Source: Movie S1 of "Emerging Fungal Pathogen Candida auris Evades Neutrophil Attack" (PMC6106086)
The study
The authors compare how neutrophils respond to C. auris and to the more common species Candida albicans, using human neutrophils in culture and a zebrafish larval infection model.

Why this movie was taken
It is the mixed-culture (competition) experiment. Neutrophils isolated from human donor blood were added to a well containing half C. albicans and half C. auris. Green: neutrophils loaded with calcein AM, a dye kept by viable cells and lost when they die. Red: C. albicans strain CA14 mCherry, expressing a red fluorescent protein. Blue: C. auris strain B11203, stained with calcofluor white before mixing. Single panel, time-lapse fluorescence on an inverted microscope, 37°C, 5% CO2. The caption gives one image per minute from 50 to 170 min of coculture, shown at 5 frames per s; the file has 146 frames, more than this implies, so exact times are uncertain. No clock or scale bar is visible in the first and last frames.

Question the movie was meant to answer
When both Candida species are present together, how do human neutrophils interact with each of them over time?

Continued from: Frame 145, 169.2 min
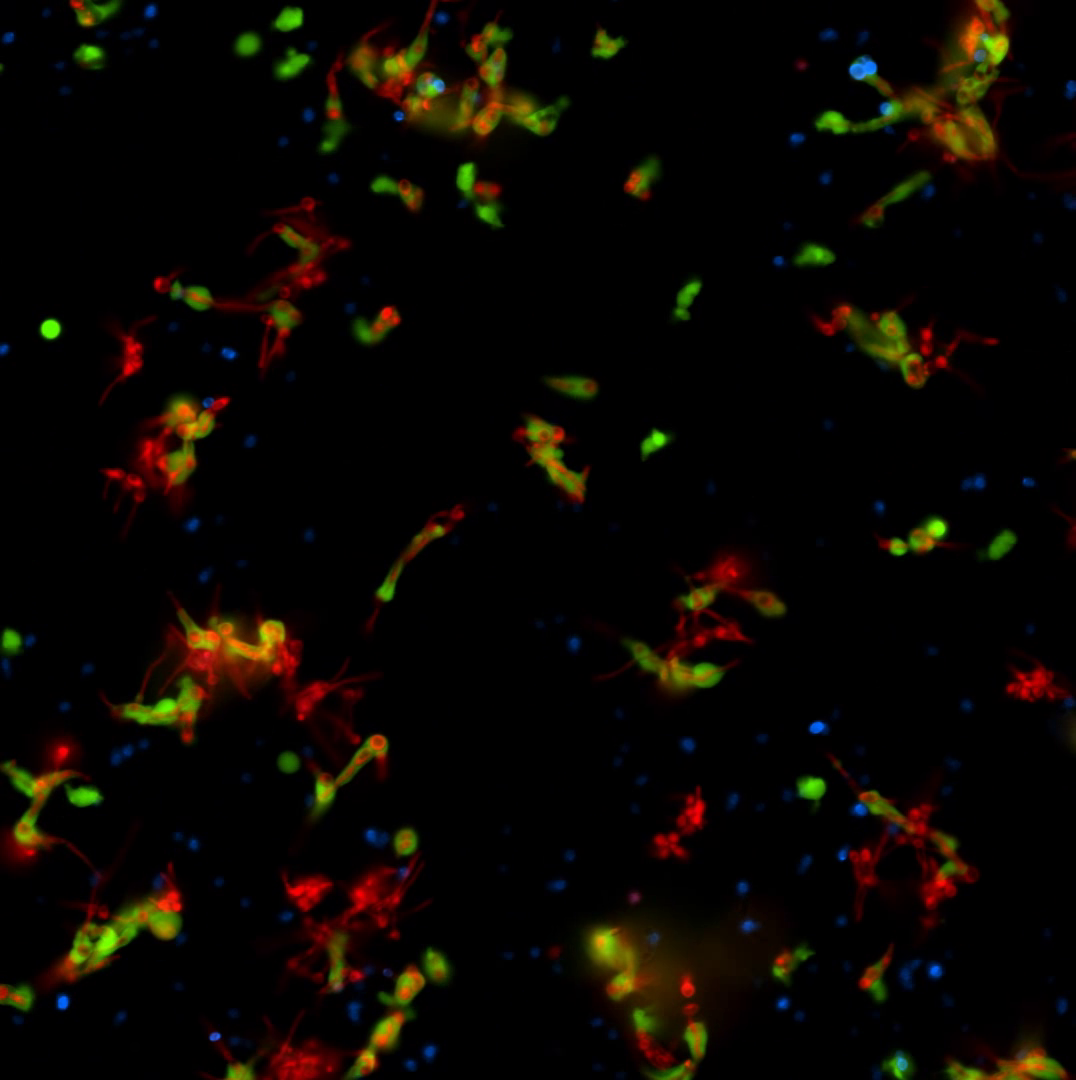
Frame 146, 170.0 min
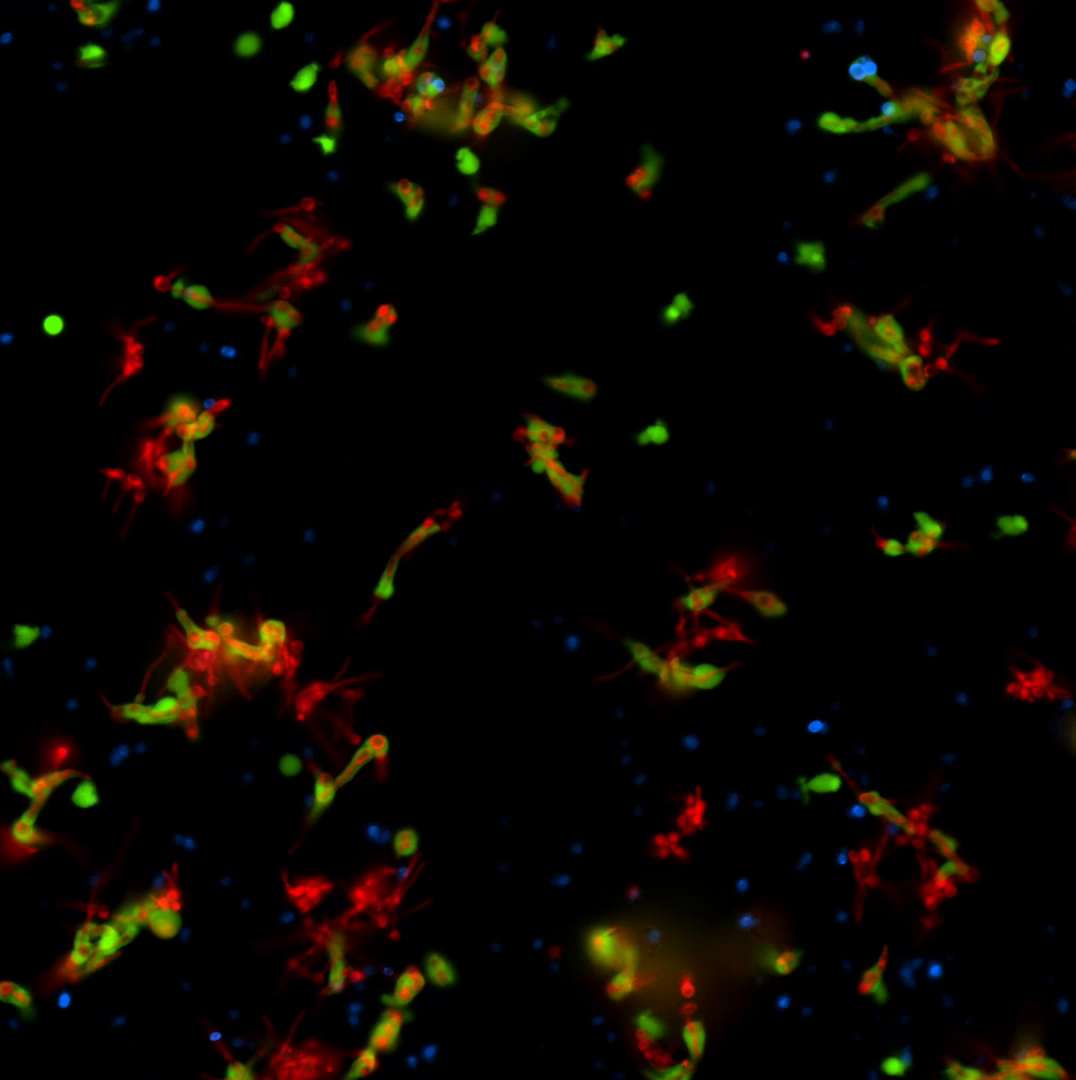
In the last minute recorded, the surviving neutrophils are still polarizing and moving, so the deaths among heavily loaded cells have not disabled the population. Near the top, a free neutrophil that lay against a *C. albicans* carrier rounds up as the two draw apart, another reversible contact. Two other carriers shift their calcein-filled lobe to a different side of their yeasts, consistent with repolarization with cargo aboard. At lower right, a rounded searcher elongates toward a *C. albicans* filament, leaving a narrow tail behind; one minute cannot show whether it will commit.

*C. auris* still lies loose around these active cells. A calcofluor-positive spot over one neutrophil near the lower edge is no longer evident, so overlap or brief contact fits better than stable uptake. No new calcein loss is clear, and the bare *C. albicans* clusters remain uncovered. The preference for *C. albicans* therefore persists to the end, although the movie does not identify the recognition signal behind it.

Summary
Human neutrophils search by crawling, stop where recognition and adhesion are strong, and then engulf the fungus or spread over it. By 50 min they already held most *C. albicans*, often several yeasts per cell, while *C. auris* lay mostly free. From 55 to 95 min, searchers repeatedly joined *C. albicans* clusters, left them or moved between them. Neutrophils carrying one or a few yeasts still migrated and repolarized, and attached cells probably pulled clusters together. Contacts with *C. auris* usually ended without capture, including protrusions that reached toward it and retracted near 107 and 114 min.

Engaging *C. albicans* carried a cost. Neutrophils on *C. albicans* lost calcein abruptly, first singly (61, 71, 84 and 88 min), then at least four together near 99 min, with further losses until about 160 min: at least 25 in all. Their fungi stayed in place, so lysis is likely. The fraction of *C. albicans* area under calcein fell from about 0.6 to 0.4. Hyphal damage, NETosis and other lytic deaths cannot be separated. Survivors re-covered some of the exposed fungi, as at 129 and 141 min. At 170 min, many neutrophils were still viable and engaging *C. albicans*, among bare, filamentous clusters and mostly free *C. auris*.

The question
Neutrophils strongly favour *C. albicans* when both species are present. They find, hold and gather on it repeatedly, whereas they touch *C. auris* and usually leave it. The movie answers this clearly for interaction: calcein covers several times more *C. albicans* than chance alignment would give, whereas it meets or rings *C. auris* about as often as chance, from 50 to 170 min. Neglect is not absolute, since a few neutrophils kept *C. auris* with them for long periods. But three of the best candidates for uptake later showed the yeast at the neutrophil's edge or outside its calcein, two of them against a *C. albicans* filament, so binding is as likely as engulfment. The movie answers only partly how the choice arises. It misses the first 50 min, measures no killing and identifies no receptor or attractant. It labels the two species differently, but in other work neutrophils also engulfed *C. auris* B11203 far less when both species carried calcofluor (PMC8265655).

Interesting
1. Neutrophil death may release live *C. albicans*. The loaded cell at upper left lost its calcein between 98.0 and 98.8 min. Its bare fungi then grew a filament from about one yeast diameter near 104 min to about three by 153 min. Survival and escape are likely here (high confidence for growth; moderate that death allowed it). Test: track filament length against calcein loss, with a death dye, and compare yeast-locked or candidalysin-null strains.

2. *C. auris* contact seems to fail after arrival, suggesting weak phagocytic-cup triggering (moderate confidence). In other work, its mannan hides β-glucan, and mannosylation mutants are engulfed more (PMC8265655), with one mutant acting without extra β-glucan exposure (PMC13712894). Test: repeat this competition with those mutants and image actin at each contact, to ask whether they convert touching into cups.

3. Searchers converge on occupied *C. albicans*, and near 153 min one settled against another neutrophil rather than on exposed fungus. This could be LTB4-like relay, fungal attraction or chance (low confidence). Test: compare tracks with simulated random walks, block BLT1, and offer fixed fungi without neutrophils.

